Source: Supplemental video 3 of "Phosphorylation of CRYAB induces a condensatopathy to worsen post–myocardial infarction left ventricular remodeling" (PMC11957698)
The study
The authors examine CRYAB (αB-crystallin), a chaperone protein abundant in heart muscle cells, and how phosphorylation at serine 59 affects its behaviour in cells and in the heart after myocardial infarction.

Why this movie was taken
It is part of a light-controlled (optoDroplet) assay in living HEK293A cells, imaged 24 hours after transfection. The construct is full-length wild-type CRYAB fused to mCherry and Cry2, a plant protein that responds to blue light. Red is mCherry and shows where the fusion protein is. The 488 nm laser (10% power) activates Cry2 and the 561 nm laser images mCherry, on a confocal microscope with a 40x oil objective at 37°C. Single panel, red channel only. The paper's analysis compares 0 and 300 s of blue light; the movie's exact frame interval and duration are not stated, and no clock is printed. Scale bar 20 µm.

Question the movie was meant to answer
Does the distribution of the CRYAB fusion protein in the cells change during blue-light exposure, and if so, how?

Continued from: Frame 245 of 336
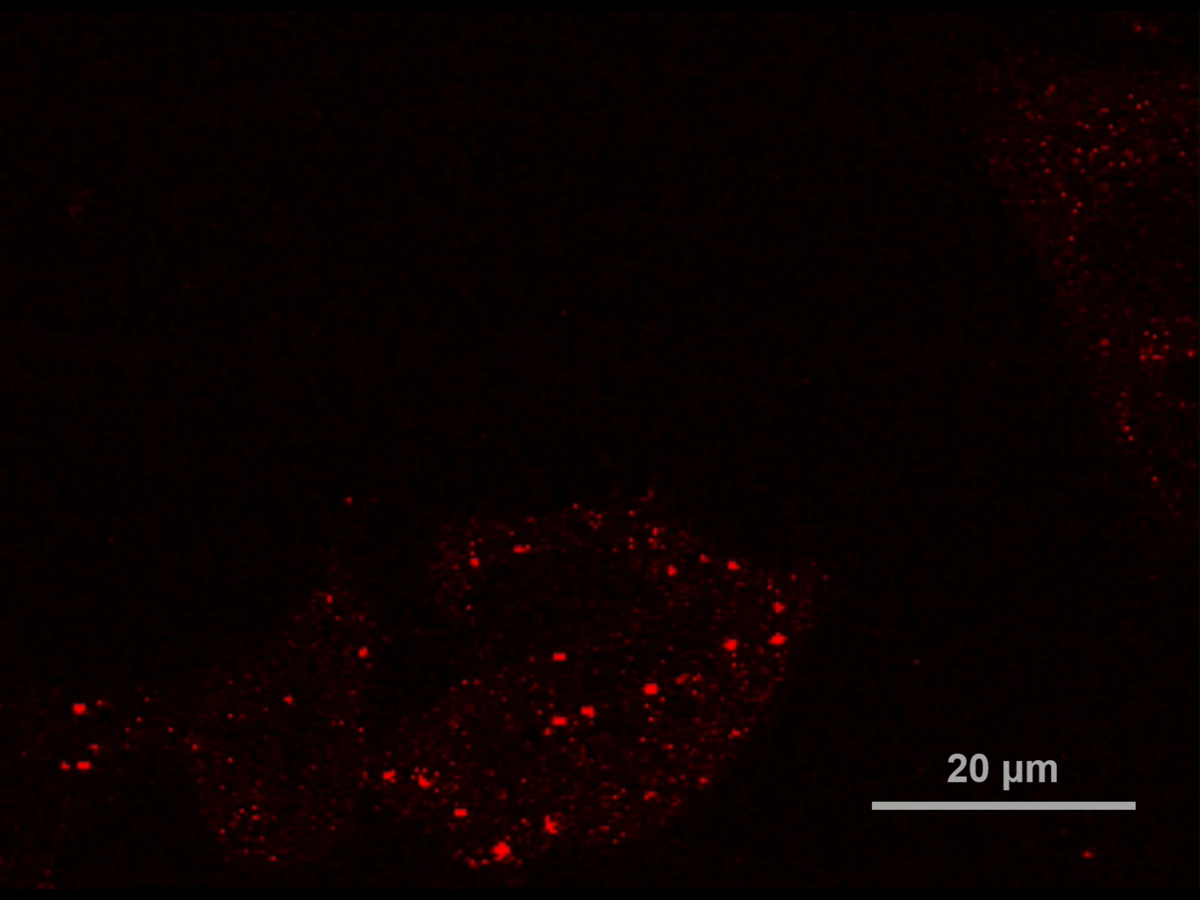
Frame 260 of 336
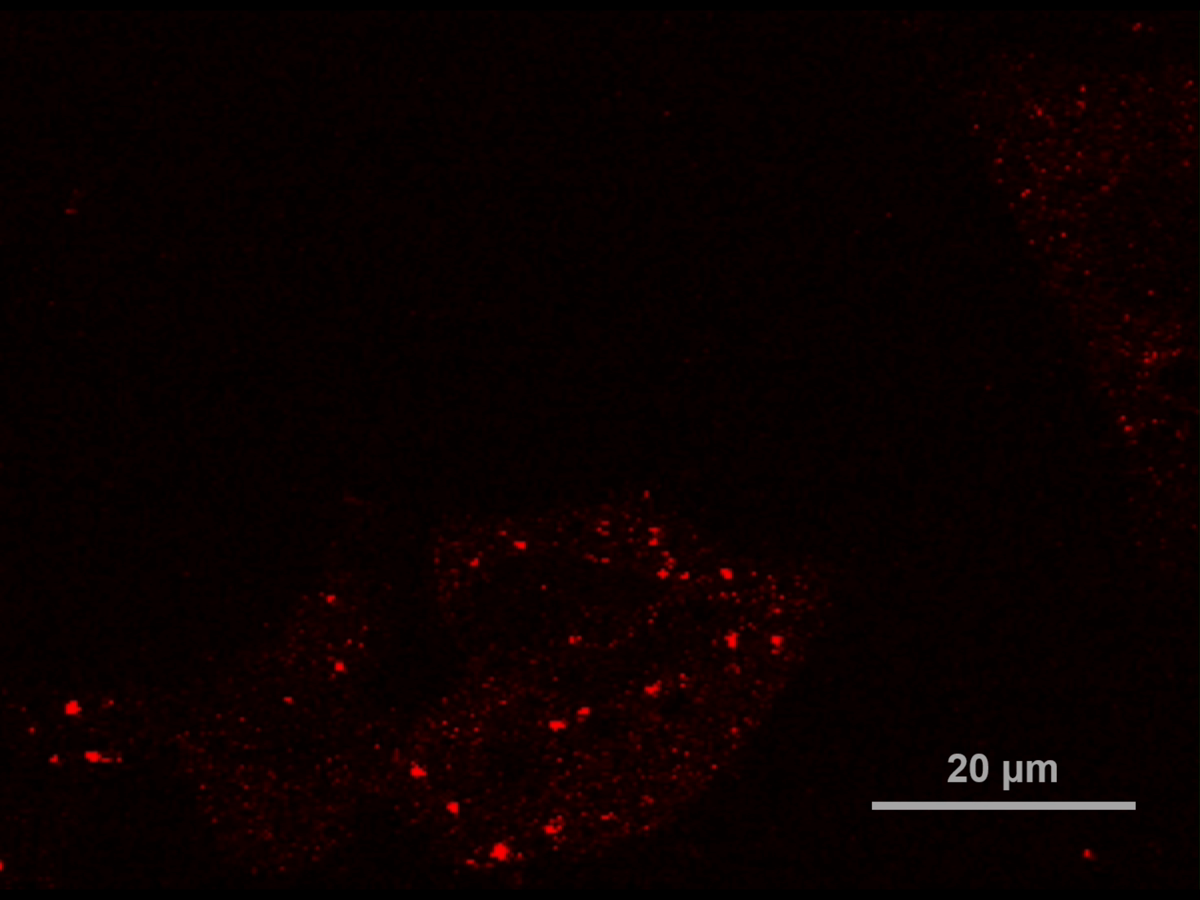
Two CRYAB assemblies in the central cell come close without convincing evidence that they join. The outer lower-edge focus and its companion, about 2.7 µm apart, fade together, return about 1.6 µm apart and nearly touching, and are then replaced by one compact focus. Coalescence of light-linked CRYAB assemblies could give that sequence, but the single focus carries only a little over half of the pair's combined signal, about as much as the larger partner alone. Loss of the smaller one, by dispersal or from the focal plane, fits better. The lower pair shows no merging either: both members brighten and separate to about 2.7 µm, then return to about 2.3 µm as they weaken.

Elsewhere, assembly is reversible or focus-dependent. The focus on the pair's other side loses its earlier compactness, which weakens my case for sustained recruitment there, and the one at the presumed nucleus shrinks to a ragged spot. Small foci meanwhile sharpen into a chain along the upper margin.

Beyond the fainter neighbour, the two close foci appear as one, then again as two about 3 µm apart, so apparent merging need not last. The neighbour now holds three foci; the edge cell remains finely speckled.

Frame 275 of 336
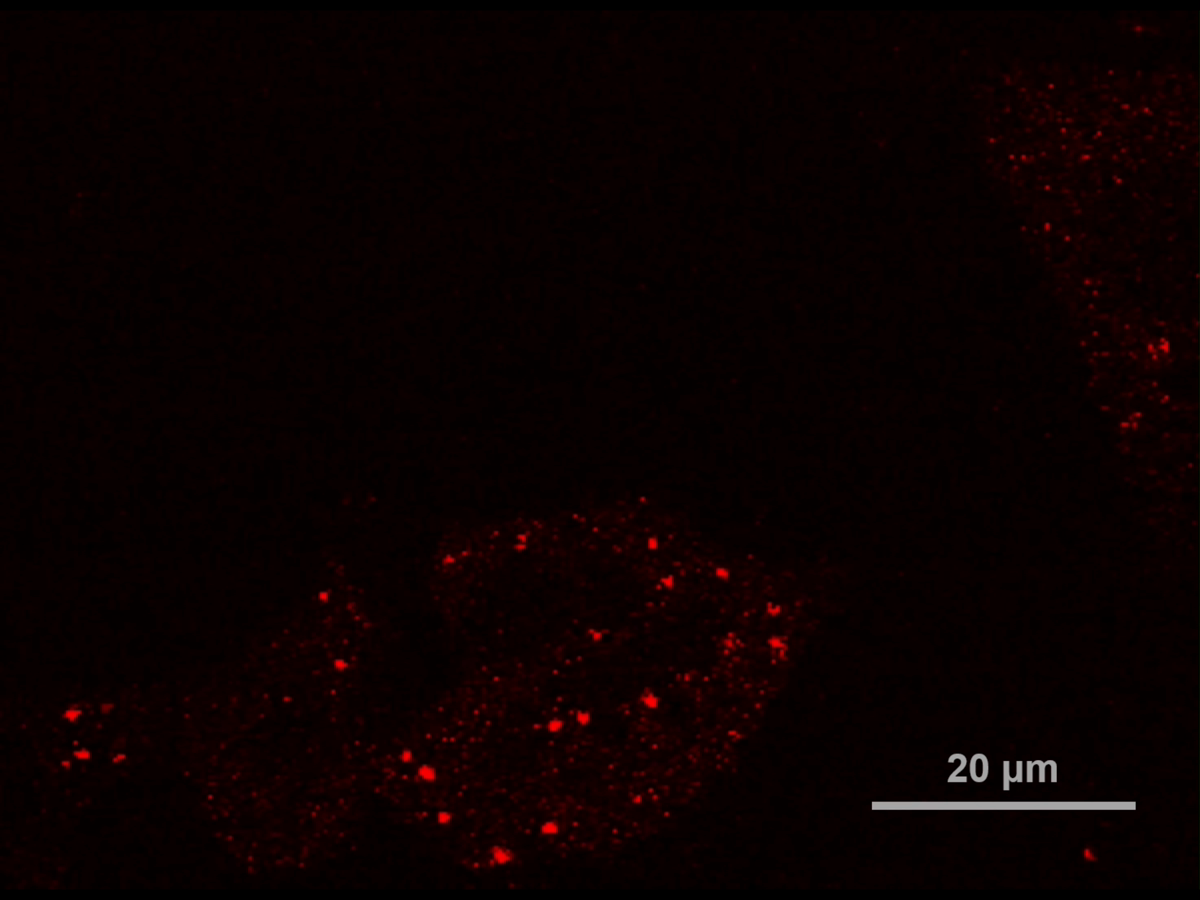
CRYAB assemblies in the central cell loosen as well as compact, and the lower-edge focus nearest the fainter neighbour is two again. Its partner appears about 1.5 µm away, the gap widens to about 2.7 µm, then narrows to 2 µm. Reappearance of a separate partner fits two assemblies that overlapped or left focus, not a completed fusion, although a new one could have formed.

On the outer side, the inward focus that had compacted breaks into scattered specks while its established neighbour persists. Light-linked CRYAB oligomers may therefore be held together only loosely there, though the focus may have left the plane. Conversely, the focus on the lower pair's other side is compact and bright again, and one at the lower edge tightens. The pair stays near 2.3 µm, unfused. The focus by the presumed nucleus also becomes compact, and it glides almost 2 µm along the nuclear border while the pair holds still, so some assemblies move over micrometres.

The upper-margin chain thins to fewer foci. The fainter neighbour keeps two bright foci, whereas the edge cell's specks cluster faintly but form no lasting bright focus. Clustering persists without clear coarsening.

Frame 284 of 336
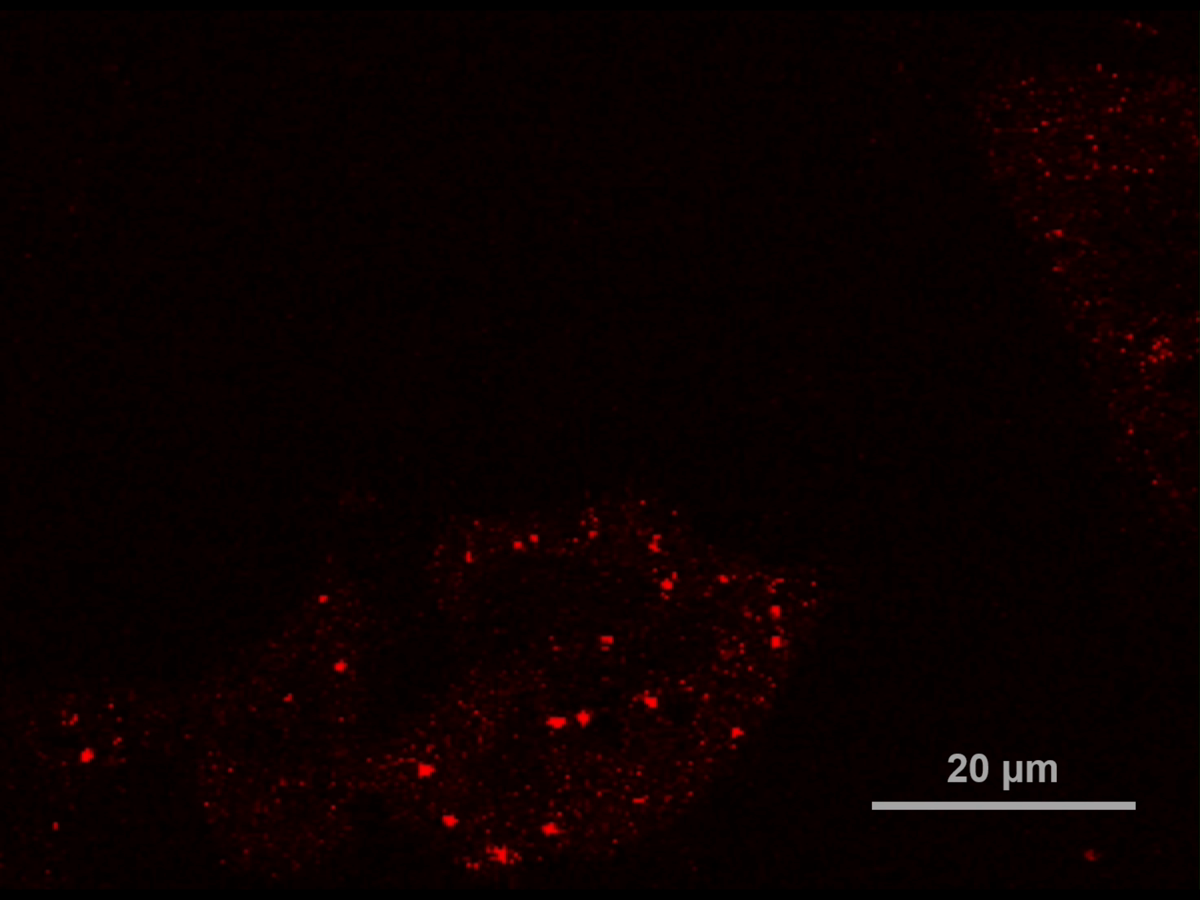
CRYAB assemblies in the central cell are again redistributing without building larger droplets, in what amounts to a single image update. The focus nearest the fainter neighbour loses its companion, last about 2 µm away, but does not enlarge. That is what focal loss or dispersal would give, rather than joining. The lower pair closes slightly to about 2 µm, and one member lengthens toward its partner, yet they stay separate.

Local compaction and loosening occur side by side. The two established outer-side foci tighten, a focus appears on the lower outer margin, and the upper-margin chain fills in again, while a lower-edge focus breaks into a ragged cluster. Light-linked CRYAB oligomers may be exchanging protein, but the cell's upper outline also changes, so a focal shift or cell movement probably contributes.

Beyond the fainter neighbour, one bright focus persists as another gives way to specks. The neighbour's own two foci stay bright, so assembly there is no longer fleeting. The edge cell keeps its faint clusters without forming a bright focus.

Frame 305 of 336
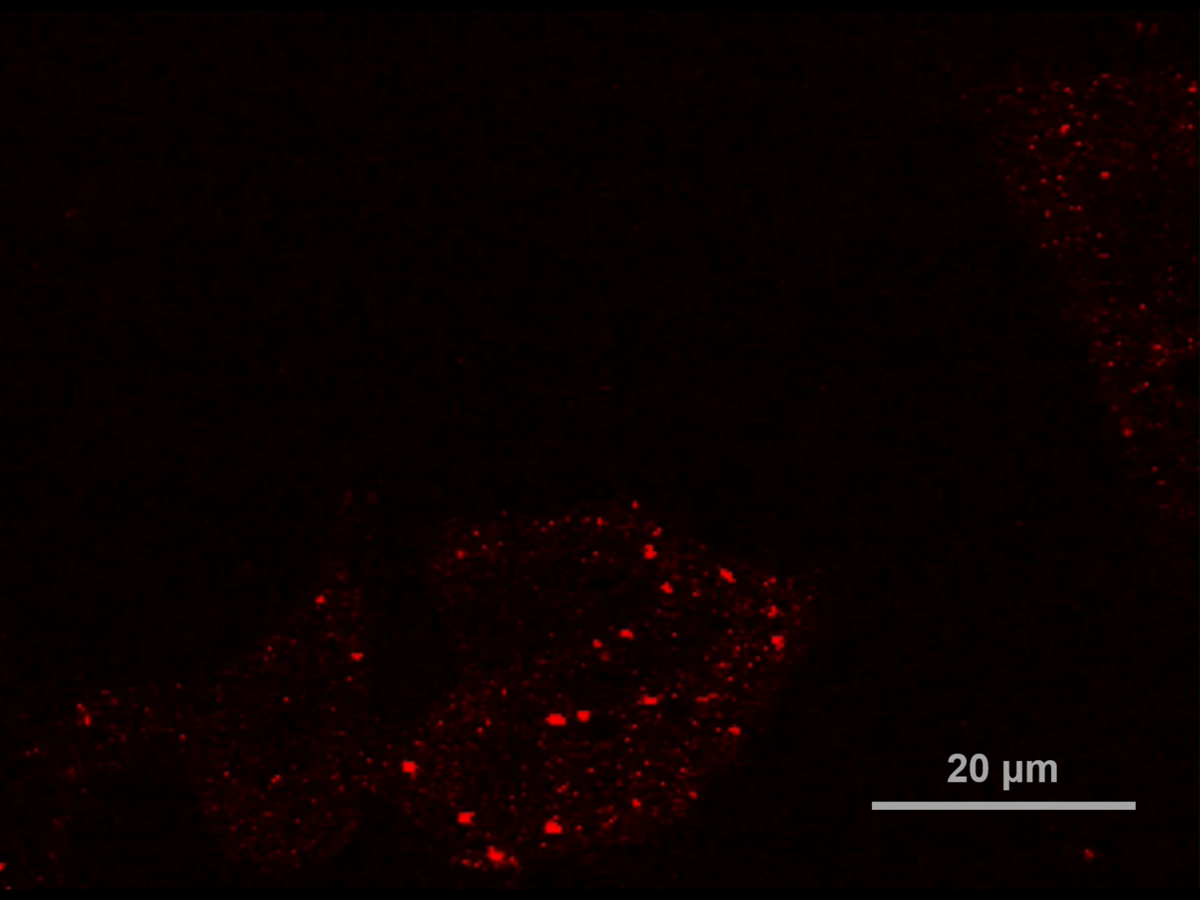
The central cell keeps its larger CRYAB assemblies while weaker ones come and go. The two lower-edge foci nearest the fainter neighbour survive every update but move in opposite directions, each by about 1.2 µm, widening their gap from about 4.2 to 5.7 µm. Whole-cell movement alone cannot do that, so these are independently mobile structures. The lower pair jitters between about 2 and 2.5 µm and ends near 2.1 µm, still unfused, even after one member again stretches toward its partner.

The focus at the presumed nucleus fades to specks, becomes compact again, then ends as two spots about 2.3 µm apart, one of them more than 1 µm farther along the nuclear border. It could have split, or a second assembly could have formed or drifted into focus. The upper-margin chain thins to fine specks, while a focus farther along the outer upper margin brightens.

The fainter neighbour keeps its two foci. Beyond it, the persistent bright focus is lost and a smaller one appears elsewhere. The edge cell's faint cluster disperses, and two small foci sharpen only at the end. Blue-light clustering thus remains dynamic, without clear coarsening.

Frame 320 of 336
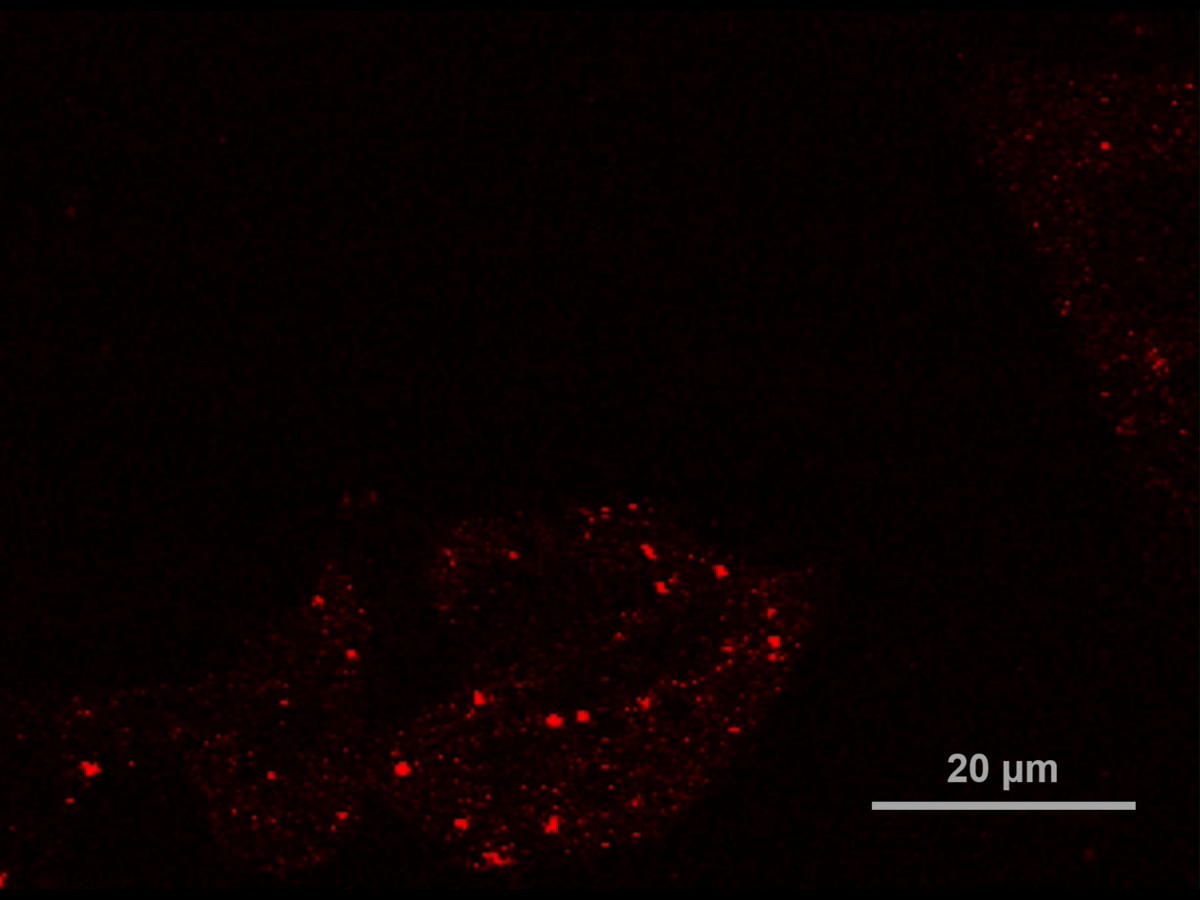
The central cell keeps exchanging weaker CRYAB assemblies around a persistent core. A bright, compact focus appears about 6 µm from the lower pair, on the side toward the fainter neighbour, in one image update and without visible precursors. Light-linked CRYAB oligomers could have condensed there, but so abrupt an arrival fits entry into the focal plane at least as well. The two spots at the presumed nucleus shrink to one and then to a faint speck, so the second was no lasting product of splitting. The pair stays 2.1–2.2 µm apart, unfused, and the focus on its other side loosens.

The focus nearest the fainter neighbour becomes rounder, while the next lower-edge focus shrinks. They remain about 6 µm apart, so no merger explains the rounding.

The fainter neighbour's two foci hold their sites. Beyond it, a bright focus appears and persists through the next update, a little over 3 µm from where a weaker one was lost; movement or new assembly could explain it. The edge cell's two small foci do not last, leaving a faint cluster and one small focus. Clustering still shows no clear coarsening.

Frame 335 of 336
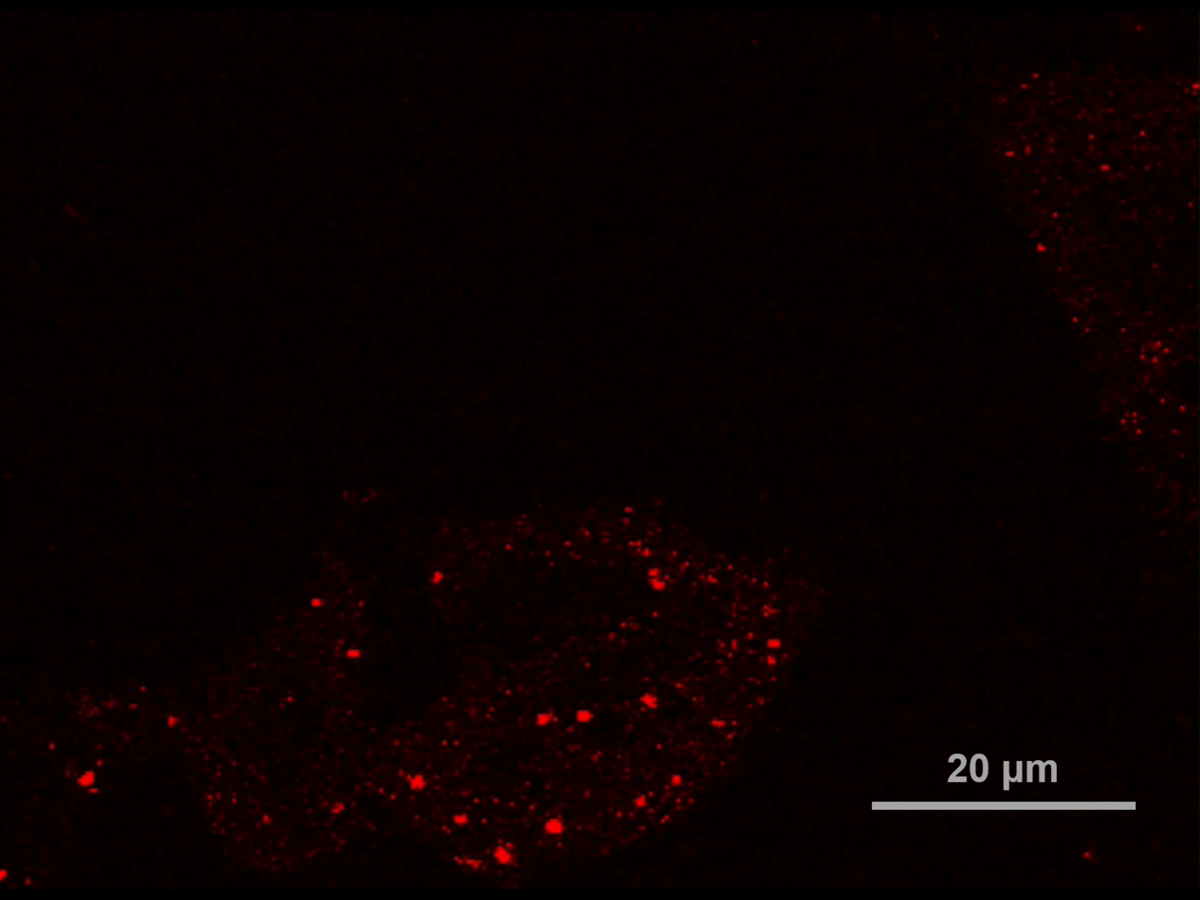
CRYAB fusion protein ends the movie as scattered small assemblies, not a few large droplets. In the central cell, the lower pair closes to about 1.9 µm, then opens to about 3 µm, while the focus on its far side and one at the lower edge become more compact. Specks at the upper margin nearest the fainter neighbour give way to a lasting focus, probably by local recruitment. The bright focus that had appeared abruptly near the pair vanishes by the next update, so focal drift now looks likelier there than condensation. Two outer upper-margin foci approach from about 2.9 to 2.3 µm, then are replaced by touching spots; joining is possible but unproven.

The neighbour keeps two foci, while the edge cell shows only fine specks and a few small foci.

Overall, CRYAB shifts from mostly dispersed to modestly clustered under blue light, unevenly between cells and without clear coarsening. Only Cry2-alone and unlit controls could assign this to CRYAB or light.

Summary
CRYAB is a chaperone whose oligomers exchange subunits (PMC7843597). In this assay, blue light makes the fused Cry2 self-associate, adding contacts between oligomers, and mCherry reports where the fusion goes. With no clock or stated frame interval, only frame numbers give the timing, and the 336 frames hold just 67 distinct images. At frame 1 the fusion is mostly dispersed, with a few specks. By frame 15 the central cell gains its first compact foci, including a close pair in the lower cytoplasm. It averages about 5 bright foci over the first 30 frames, 9 by frames 62–90, 13 by frames 121–150 and 15–16 from about frame 180, then levels off. Several lasting foci brighten by roughly 10–40% yet stay about 1 µm across, so new sites rather than a few growing droplets account for most of the change. Weaker foci come and go around a lasting core. The fainter neighbour has a recurrent focus from about frame 67 and two steady ones from about frame 232; the dim region beyond it gains bright foci from about frame 175, while the edge cell stays mostly finely speckled. The dispersed signal shows no sustained fall in the central cell, so neither strong bleaching nor depletion is evident. Movement through the focal plane probably explains some turnover.

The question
Yes, the distribution changes: CRYAB fusion protein goes from mostly dispersed to scattered, compact, mainly cytoplasmic foci. In the central cell, frame 1 against frames 79 and 185 shows this best, and frame 335 shows that clustering lasts. The response is uneven between cells. The movie answers the question clearly for redistribution in the central cell, but only partly for cause and mechanism. It contains no unlit or Cry2-alone control, and its first frame may already include blue light. A companion movie that is probably the Cry2-only control, though not labelled as such, stays diffuse with no comparable foci, and mCherry–Cry2 alone also stayed diffuse in another HEK293T study (PMC13604679). That supports a contribution from CRYAB. Fusion was never tracked convincingly: where two foci seemed to become one near frame 255, the single focus held only about as much signal as the larger partner, and two were seen again in the next image. Liquid-like condensation is therefore not shown. The movie also says nothing about Ser59.

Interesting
First, the lower pair ranges from about 1.8 to 4.1 µm apart, mostly 2–3 µm, from its appearance to the end without merging. Another focus instead glides about 5 µm along the border of the presumed nucleus between about frames 240 and 305, if it is one structure. Tethering, caging by cytoplasm or gel-like surfaces could explain the pair; confinement is evidently local. I am confident of the separation, not the cause. Fast 3D tracking, FRAP and cytoskeletal disruption would test it.

Second, the edge cell starts with dispersed signal close to the central cell's, yet forms few lasting foci, while dimmer cells form some. Expression alone may not set the threshold; client load, cell state or illumination could matter. However, the dispersed signal of the fainter neighbour and the region beyond it rises by about 40% or more during the movie, so a focal or shape change may have brought more of them into view. My confidence is moderate to low, with so few cells and one focal plane. Z-stacks of many cells, relating starting mCherry to clustering, would test it.

Third, lasting foci lie mainly around a dim oval, probably the nucleus (clearest at frames 260 and 335). CRYAB may be largely excluded from it, or cytoplasmic clients may seed assembly. I am fairly sure of the pattern but unsure of the nucleus. A nuclear dye and a nucleus-targeted construct would test this.

